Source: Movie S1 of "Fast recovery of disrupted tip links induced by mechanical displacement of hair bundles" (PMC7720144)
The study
The authors use hair cells from the rat cochlea and bullfrog sacculus. Tip links are fine filaments joining neighbouring stereocilia of the hair bundle; they need calcium and pull on the transduction channels. The authors disrupt them with a calcium chelator, EDTA, and measure electrical or mechanical responses under different bundle displacements.

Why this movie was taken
It follows the movement of one living bullfrog saccular hair bundle under the microscope, seen from above. Such bundles can oscillate spontaneously in physiological solutions, which requires working transduction; bundles with large, readily visible oscillations were selected. The image is greyscale, with no fluorescent marker. The pipette at upper left can release EDTA by an electrical current (iontophoresis); the dark object at upper right is a metal-coated glass stimulus fibre that can push the bundle in the negative direction (toward its short edge). Positive is to the right. Single panel with black side borders; no clock or scale bar is visible, and frame interval and scale are not given.

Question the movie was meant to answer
How do the bundle's position and spontaneous movement respond, if at all, to the chelator and to pushing by the fibre?

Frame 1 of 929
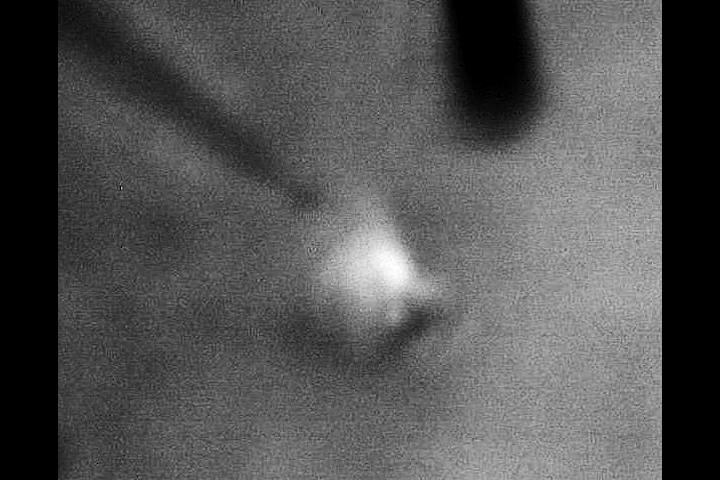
A single living hair cell of the bullfrog sacculus holds up its hair bundle, seen end-on as the bright, compact patch, probably because the packed stereocilia guide light. The stereocilia rise in height toward the positive side, on the right, and tip links run obliquely from each shorter tip to its taller neighbour. These links are known to be made of cadherin-23 and protocadherin-15, which need bound calcium to stay stiff and joined. Their tension pulls on the transduction channels and holds the bundle toward its short edge, against the elastic stereociliary pivots. In healthy bundles, channel gating, calcium entry and myosin-driven adaptation keep resetting this tension, producing spontaneous oscillation.

EDTA would strip calcium from the links. If they part, the pivots should carry the bundle in the positive direction and oscillation should stop. A negative push slackens the links, so it tests whether tension affects their survival.

For now the bundle appears intact and free: the pipette tip lies close by, while the fibre stands clearly apart from it. Nothing here shows that EDTA is being released. One still frame cannot reveal oscillation or the state of the tip links, which are too fine to see, so this position serves only as a provisional reference within a possible cycle.

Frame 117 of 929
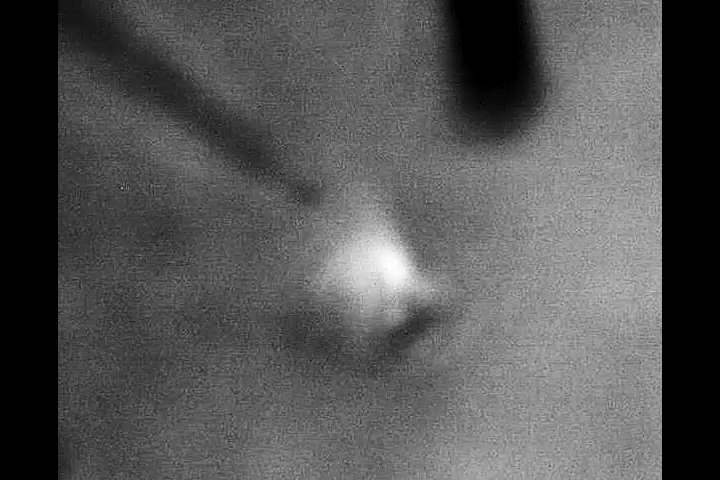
The hair bundle is oscillating spontaneously about a steady mean position, so its transduction machinery is probably working. The tall-side margin swings back and forth by about 3–4% of the bundle's width, often reversing between neighbouring sampled moments, and the bright core moves with it. The structure projecting from the tall edge, possibly the kinocilium, swings along. The fibre drifts only slowly and by much less, so shaking of the whole image does not explain the movement.

In frog saccular hair cells, such swings are known to arise when opening channels relax tip-link tension, calcium enters, and channel reclosure and myosin-driven adaptation pull the bundle back toward its short edge. That cycle needs links under tension. The lack of any lasting step toward the tall edge fits the same reading: tension and the stereociliary pivots are balanced on average.

The fibre remains clear of the bundle, so it is not slackening the links. The pipette's closeness alone does not show that EDTA is flowing. This stretch is an active baseline. The cycle lasts no more than a few frames, too close to the sampling to time it exactly.

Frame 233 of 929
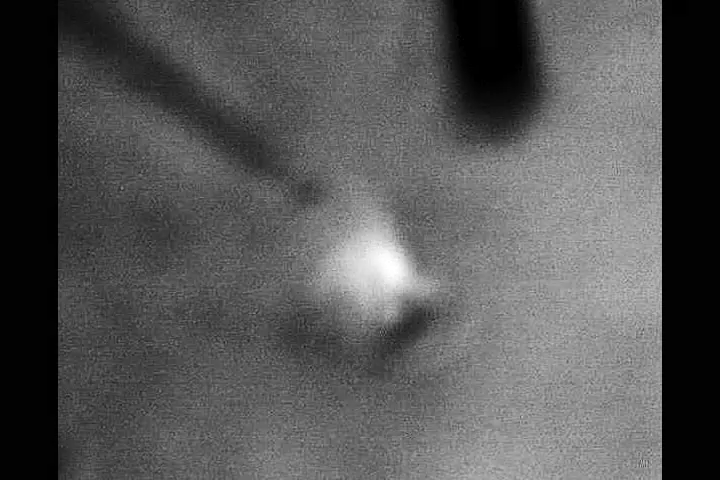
The hair bundle keeps oscillating at the same size about the same mean position, so its tip links are probably still joined, taut and coupled to working channels. The tall-side margin again moves back and forth by about 3–4% of the bundle's width, and the core follows. The fibre's small shifts do not track these swings, so movement of the preparation is a poor explanation.

In each cycle the bundle spends part of its time toward the tall edge, where channels would be open, and part toward the short edge, where closed channels and adaptation motors would hold more tension. Which phase has which channel state is inferred; nothing here reports channel current. In other recordings, frog saccular bundles usually swing by tens of nanometres, so this is a large oscillation, as expected from the way the bundle was chosen.

The fibre remains clear, so the links are not being slackened. There is no lasting step toward the tall edge and no loss of swing. If EDTA has been released, it has not yet parted enough links to matter; more probably, this is still baseline.

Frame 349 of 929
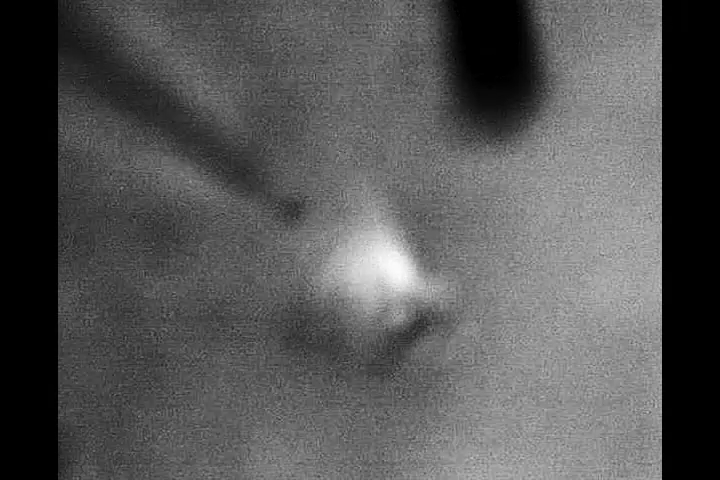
The hair bundle abruptly loses tip-link tension: it jumps toward its tall edge and its oscillation stops. Swings continue until frame 281. Between 281 and 283 the margin leaps positively, then creeps a little farther and settles by about 291, roughly 4% of the bundle's width beyond its former mean and past the positive extreme of its swings. From there it is almost still. The fibre barely moves, so drift is a poor explanation.

This fits EDTA stripping calcium from the cadherin links: as they part, the stereociliary pivots straighten toward their relaxed position, and the channels lose the tension that drives the cycle. Just before the jump, the last negative swings, at 277 and 281, reach farther toward the short edge than usual. In rat cochlear bundles, EDTA likewise produces a negative movement before the positive one, because falling calcium first raises link tension [PMC6464607]. Here that sign rests on very few frames and is only suggestive.

EDTA release itself is unseen. The pipette tip backs away only near the end, after the jump, so its movement did not cause it. The bundle stays displaced and quiet, untouched by the fibre.

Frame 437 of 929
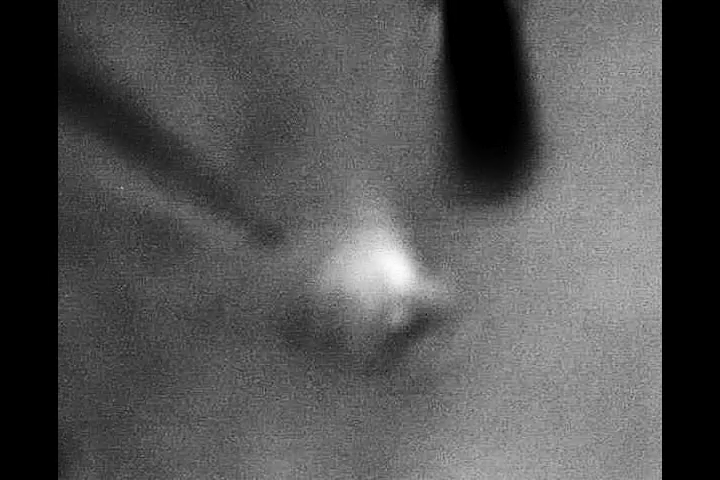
The hair bundle stays displaced toward its tall edge and silent, as expected if most tip links have parted and the stereociliary pivots alone set its resting position. Its core and tall-side margin hold their place to within about 1% of the bundle's width, and the swings that ran through the baseline are absent. Loss of oscillation together with a lasting offset is hard to explain as one long phase of a cycle. The pipette backs off slightly further early on, yet the bundle does not settle back, so neither tension nor the oscillation is restored on its own over this interval. Whether chelator has stopped flowing is unknown.

The fibre begins to advance only near the end, closing on the tall side without visibly touching or moving the bundle. This order revises my first note: rather than protecting intact links, a later push would probably test whether separated link ends can rejoin. Tilting the bundle negatively should bring the upper and lower cadherins closer together, and rejoining would also need calcium to return.

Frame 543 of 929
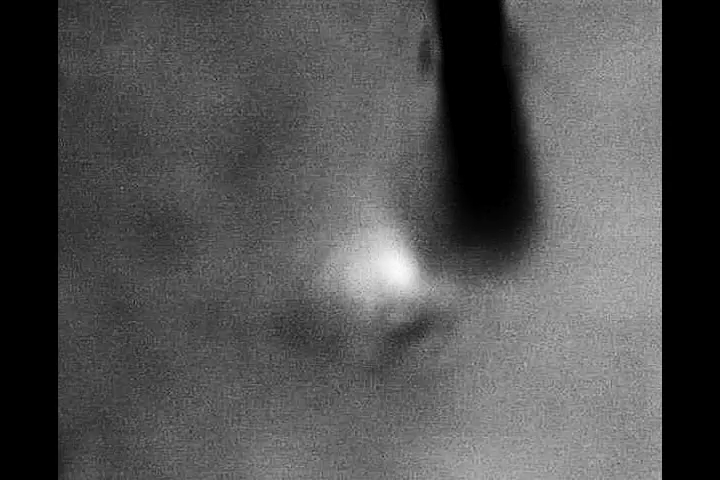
The hair bundle stays in its positive, relaxed and silent posture even after the chelator source is gone, so calcium's return alone does not visibly restore tip-link tension or oscillation here. The pipette withdraws partway through the interval and then leaves the view. Any EDTA left near the stereocilia should then disperse quickly, letting bath calcium re-bind the cadherins. Yet the bundle's core and tall-side margin do not move back toward the short edge, and its swings do not return.

This fits links that have parted rather than merely softened. With the pivots straightened, the cadherin-23 and protocadherin-15 ends are probably held too far apart to meet, and adaptation motors have nothing to pull against. In mouse inner hair cells, unaided recovery of transduction current after chelation took about 12 hours, and links of normal composition about two days [PMC3679001].

The fibre advances, pauses, then advances again until its tip lies beside the tall edge. The bundle shows no clear negative deflection, so any contact is not yet a push. Its slight dimming and narrowing near the end may only reflect shading by the fibre or focus.

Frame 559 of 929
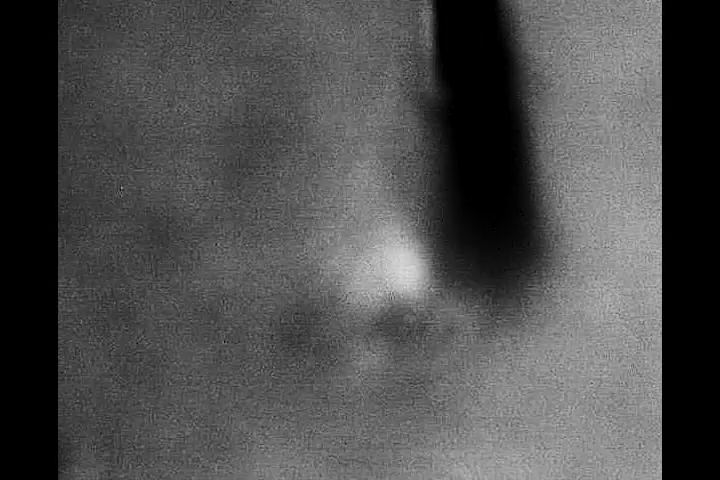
The hair bundle stays in its relaxed, positive posture and has not yet been pushed, so nothing here brings the separated link ends closer together. Its bright core gradually dims and blurs, but it does not move toward the short edge; if anything, it sits very slightly farther toward the tall side. Dark features beside the bundle and on the fibre's shaft change sharpness at the same time, so a change of focus explains this small offset and dimming better than further loss of tension or injury to the stereocilia.

The fibre's blurred tip extends farther along the tall edge and nearly meets it, probably because it is being lowered to the height of the stereociliary tips. Contact there would give the greatest leverage about the basal pivots. Even if they now touch, the bundle is not being visibly deflected, so this is positioning before a push. The core drifts smoothly with the focus and shows no back-and-forth swings like those of the baseline, so oscillation has probably not resumed.

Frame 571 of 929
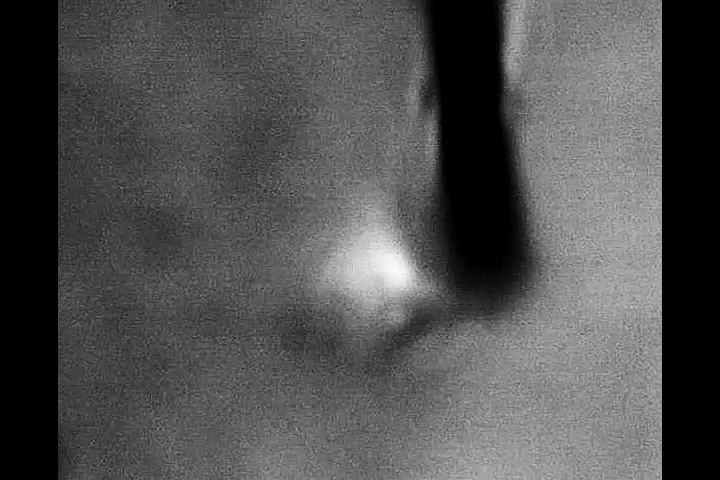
The hair bundle remains structurally intact, and it may be starting to yield to the fibre only at the end of this interval. Its bright core first fades further while structures beside it sharpen, then returns brighter and more compact as the fibre's outline also sharpens. This reversal supports a focus change for the earlier dimming, and argues against collapse or injury of the stereocilia.

Late on, the bundle's core shifts slightly toward the short edge as the fibre makes a similarly small move the same way. If they are in contact, the fibre is beginning to tilt the stereocilia about their basal pivots, which would bring the parted cadherin-23 and protocadherin-15 ends closer. However, the focus changes at the same moment and could account for much of the shift, so a push is only possible here. Recovery of tip-link tension is not shown: the bundle would have to hold a negative position after the fibre leaves, or resume oscillating.

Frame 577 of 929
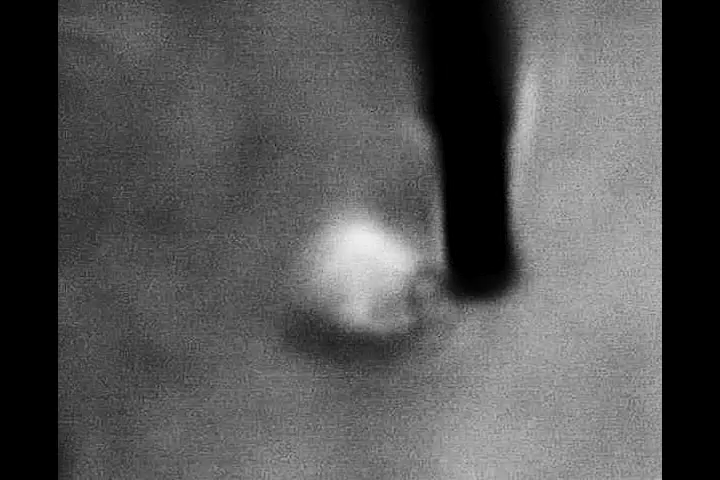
The hair bundle is probably still standing unpushed in its relaxed posture, so the parted link ends have not been brought closer. Its bright core broadens and its centre spreads toward the short edge, but the tall-side margin stays almost in place. A push should carry that margin along too. The fibre's tip sharpens and narrows over the same moments without advancing, so a refocus, probably toward the stereociliary tips, explains the bundle's new shape better than tilting about the pivots.

The sharper view also shows a gap between fibre and bundle, which makes the early push I suggested in the last note unlikely: much of that near-contact was blur. A small rounded structure now appears in the gap at the tall edge. It may be the bulb of the kinocilium, which in frog saccular bundles stands beside the tallest stereocilia and can pass a fibre's force to them. Tip-link tension remains untested.

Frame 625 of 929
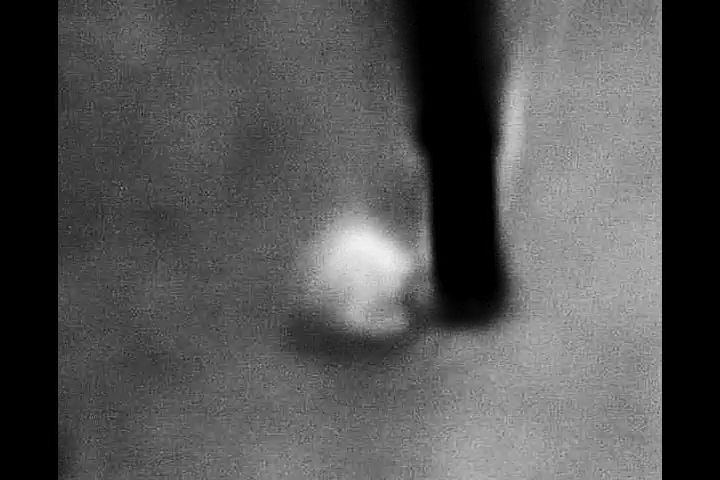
The hair bundle is still in its relaxed posture, but the fibre has now probably met its kinocilium, the natural handle for pushing the stereocilia. The fibre first slides along the tall edge until its tip lies level with the small rounded structure I took to be the kinociliary bulb, and the bundle does not respond. After a pause, the fibre moves sideways in the negative direction and the gap closes. The putative bulb now looks squeezed between fibre and bundle.

The bundle's bright core hardly follows. Its tall-side margin may give very slightly, but no more than shading by the fibre could produce. Most of the fibre's travel therefore closed the gap or shifted the bulb, and little tilt has reached the basal pivots. The parted cadherin ends are probably still apart, since a negative push would have to tilt the stereocilia enough for upper and lower strands to overlap. This is the start of the mechanical test; neither restored tension nor oscillation is shown.

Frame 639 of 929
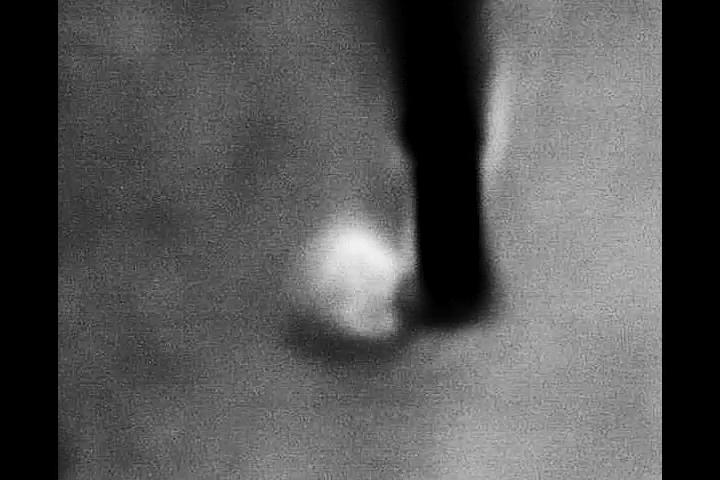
The hair bundle is now being tilted toward its short edge, the first convincing push. As the fibre advances in small, gradual increments, the tall-side margin follows in step and the bright core shifts less, while the dark zone at the bundle's foot and the surrounding epithelium hardly move. That pattern fits stereocilia rotating about their basal pivots rather than drift or refocusing: tall tips travel farther than short ones for the same tilt. The putative kinociliary bulb stays pressed between fibre and bundle, so it probably passes on the force. Shading could exaggerate the margin's retreat, but the core's shift supports real tilt.

This tilt should slide the cadherin-23 ends down toward the protocadherin-15 ends. With calcium presumably back, they could now meet and bind, though links are not visible. The fibre imposes the present position, so it says nothing yet about restored tension; that requires release.

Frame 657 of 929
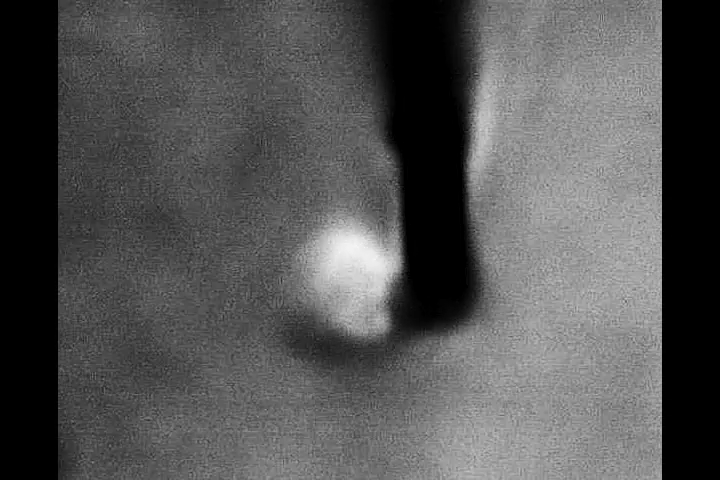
The hair bundle is tilted farther toward its short edge, and the fibre holds it there without visible recoil. As the fibre advances in small steps, the tall-side margin follows through roughly half of its travel. The bright core moves about as much, the short-side edge less, and the dark foot does not shift. This gradient again fits rotation about the basal pivots, although the fibre's shadow may exaggerate the margin's retreat. The stereocilia stay together as one compact patch, as expected if other lateral links, which are known to resist EDTA better, still couple them.

The added deflection is a little under a tenth of the bundle's width, bringing the total since first contact to nearly a fifth. That is probably many hundreds of nanometres and several times the swing of this bundle's own earlier oscillation. In frog bundles, shear between neighbouring stereocilia is only about a seventh of tip movement, so such a large push might slide parted cadherin ends by tens of nanometres or more, enough for overlap. Whether they rebind cannot be seen while the fibre dictates position; release remains the test.

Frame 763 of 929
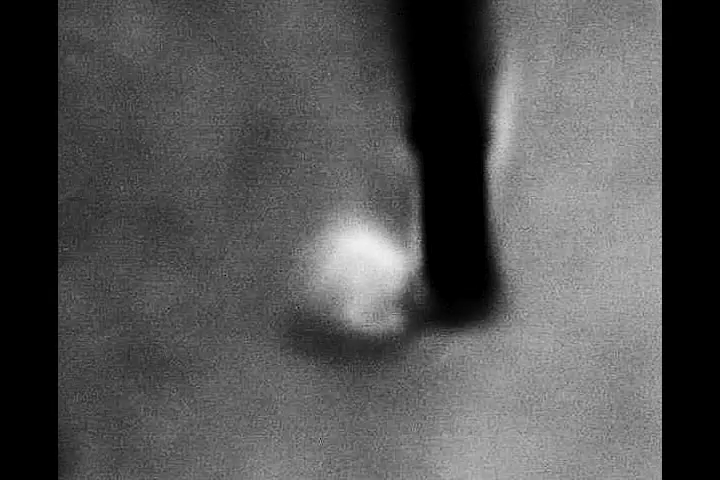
The hair bundle is pushed about as far again toward its short edge, held there for most of the interval, then swings back as the fibre retreats. The advance lasts until about frame 679 and carries the tall-side margin another tenth of the bundle's width or more and, less, the bright core. From then until about 737 the stereocilia stay compact and keep nearly the same tilt, so any parted cadherin ends brought into overlap have a sustained chance to meet and bind, provided calcium has returned.

Late on, the fibre backs off, first slightly and then well past its starting point here. The margin and core follow it in the positive direction, and the bright patch broadens again. Bent basal pivots springing back would do this, so the bundle has kept its elasticity; adhesion to the fibre could also draw it along.

This return does not rule out rebound links. The fibre still lies against or very near the tall edge, so the bundle's own resting position remains unknown. Only full separation will show whether tension holds it short of its earlier relaxed posture, and whether it oscillates.

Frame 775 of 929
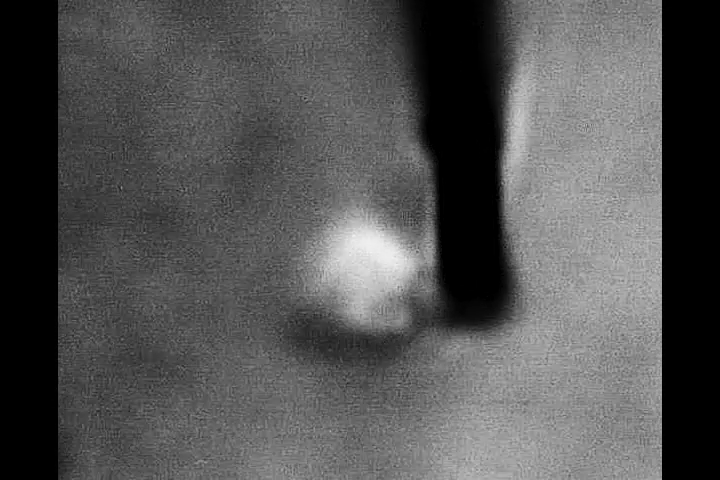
The hair bundle is now being drawn past its pre-push posture by the retreating fibre, so something probably still ties the two together. As the fibre backs away in small steps, the tall-side margin follows by about two-fifths of its travel and the bright core by about a quarter, while the dark foot stays put. From about frame 771 the margin lies farther toward the tall edge than it did just before contact, and by the end it is some 3% of the bundle's width beyond. Pivots springing back, with or without links, should not overshoot the relaxed posture. The nearby fibre's shadow would hide a positive offset rather than create one.

The gap that opens still holds a faint, blurred structure, probably the kinociliary bulb. It may be adhering to the fibre and stretching between it and the stereocilia, which would explain why the bundle lags but still moves.

Release has therefore probably not happened. The bundle's own balance of pivots and any rejoined cadherins remains hidden, and a positive pull would load rejoined links with extra tension. No oscillation is evident while the fibre holds it.

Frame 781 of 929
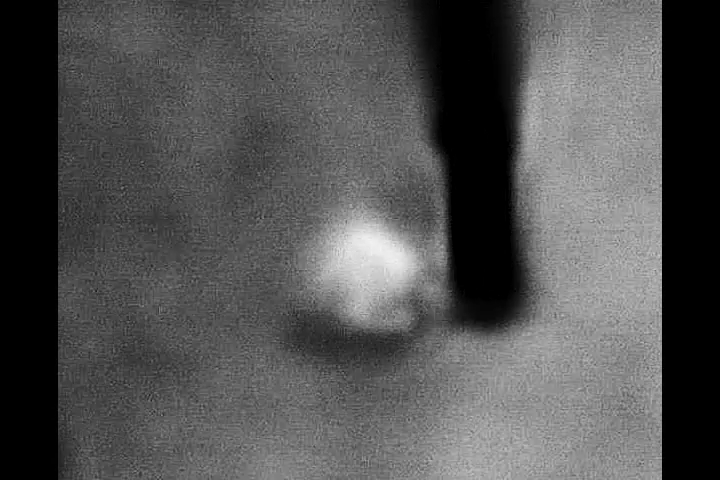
The hair bundle is still being pulled toward its tall edge as the fibre retreats, slowly and then faster at the end. The tall-side margin advances steadily by another 4% or so of the bundle's width, and the bright core shifts the same way by a little less, while the dark foot stays put. The movement runs in one direction with the fibre, so it is not flicker. The margin now lies well beyond its place before the push, where neither relaxed pivots nor rejoined links would carry it.

The faint structure in the widening gap, probably the kinociliary bulb, spans the space between bundle and fibre. Adhesion there remains the simplest link, although it stretches: the fibre travels about three times as far as the margin. The pivots are now probably bent in the positive direction, storing elastic force that would drive the bundle negatively if the contact let go. Any rejoined cadherins would be pulled tighter too.

The bundle's position is therefore still imposed, and no oscillation is evident under this hold. Tip-link recovery remains undecided until the fibre is clear.

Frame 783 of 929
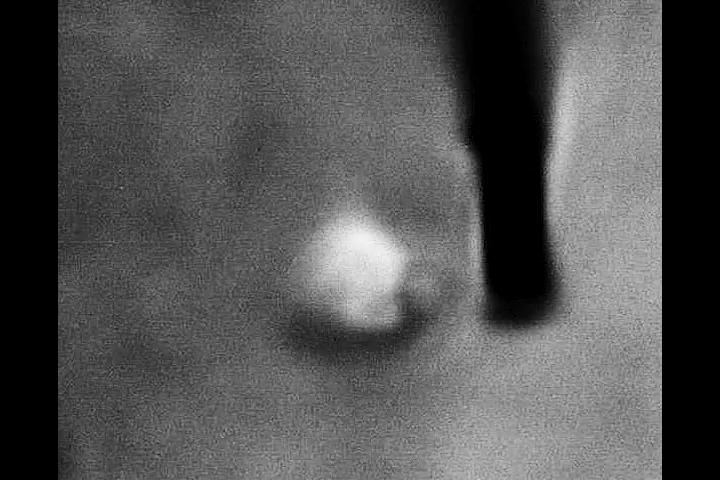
The hair bundle snaps toward its short edge by itself, the first clear sign that something other than the fibre is pulling it that way. Within two frames the fibre leaps away in the positive direction, while the tall-side margin moves about 13% of the bundle's width the opposite way. The bright core follows by somewhat less and the dark foot stays put. Losing the fibre's shadow should make the tall-side margin appear to extend, so its retreat is real tilt.

The simplest cause is a sticky contact letting go: the fibre, probably through the kinociliary bulb, had been holding the bundle positive, and it recoiled once freed.

Positively bent pivots alone would return the bundle to its relaxed posture. It goes farther: the margin stops about 5% of the bundle's width short of where it stood just before the push, an offset about as large as the jump when tension was lost. Rejoined cadherins under tension would do this. The focus is similar but not identical at the two times, and a single negative phase of a renewed oscillation is also possible. Whether the bundle holds this position will help decide.

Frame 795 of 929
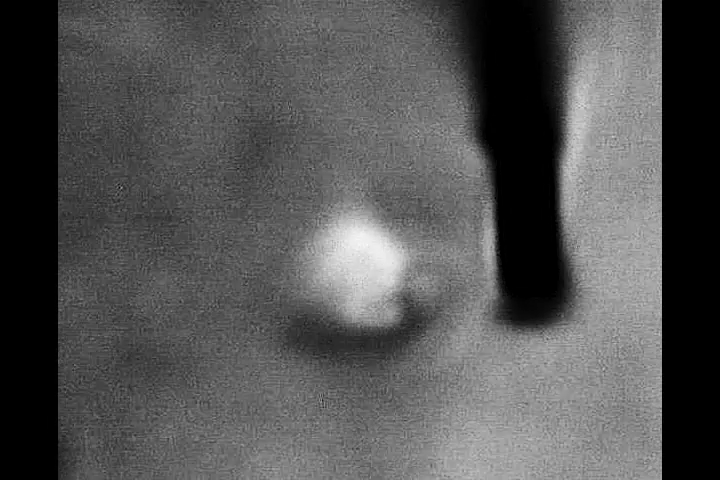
The freed hair bundle holds the more negative position it reached when the fibre let go, so its own pivots and any rejoined tip links now set its posture. The fibre withdraws further, but the bright core, tall-side margin and dark foot stay in place within the flicker between views. The putative kinociliary bulb remains beside the tall edge as a small, rounded structure and does not trail after the fibre, so the sticky contact has probably ended.

This steadiness makes the last swing look like a lasting recoil rather than a brief negative phase of oscillation. The margin continues to rest about 5% of the bundle's width short of its place just before the push. Pivots without links, first stretched positively by adhesion, should have recoiled only to that earlier place. The offset therefore favours cadherin ends that rebound during the push and now pull against the pivots, although a small difference in focus between the two times keeps this from being proof.

The swings seen before tension was lost have not clearly returned. Renewed oscillation would be the stronger sign that the rejoined links load working channels.

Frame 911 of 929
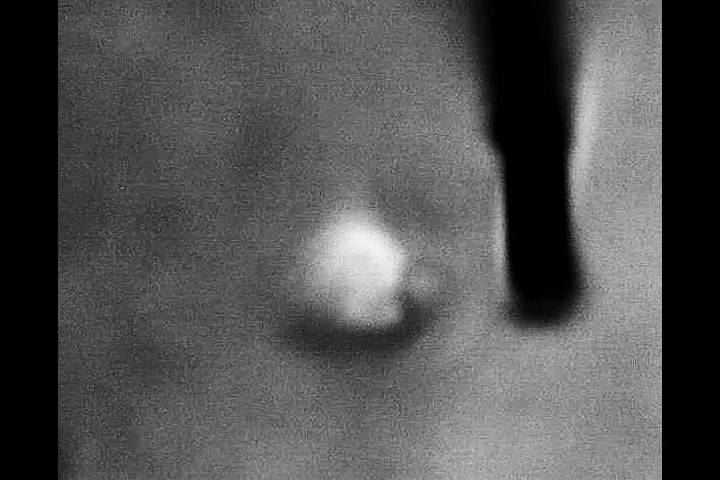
The free hair bundle begins to oscillate again while keeping its more negative mean posture, so its tip links are probably joined, under tension and pulling on working channels. At first it makes broad, slow excursions, near frames 801 and 817. From about 821 it swings back and forth by up to about 3% of the bundle's width, often reversing between neighbouring sampled moments. The whole height of the tall-side margin moves together, and the putative kinociliary bulb swings with it. The fibre draws back a little early on and then stays still, well clear, while the swings go on, so neither the fibre nor image shake drives them.

These movements are several times larger than the residual jitter during the silent stretches, and about two-thirds the size of the baseline swings. Pivots without links could hold a steady position but could not cycle. Oscillation needs calcium entry, channel gating and adaptation motors acting through links, so this supports cadherin-23 and protocadherin-15 having rebound during or soon after the push. The smaller size may mean that fewer links rejoined or tension is lower, though the changed focus could also affect it.

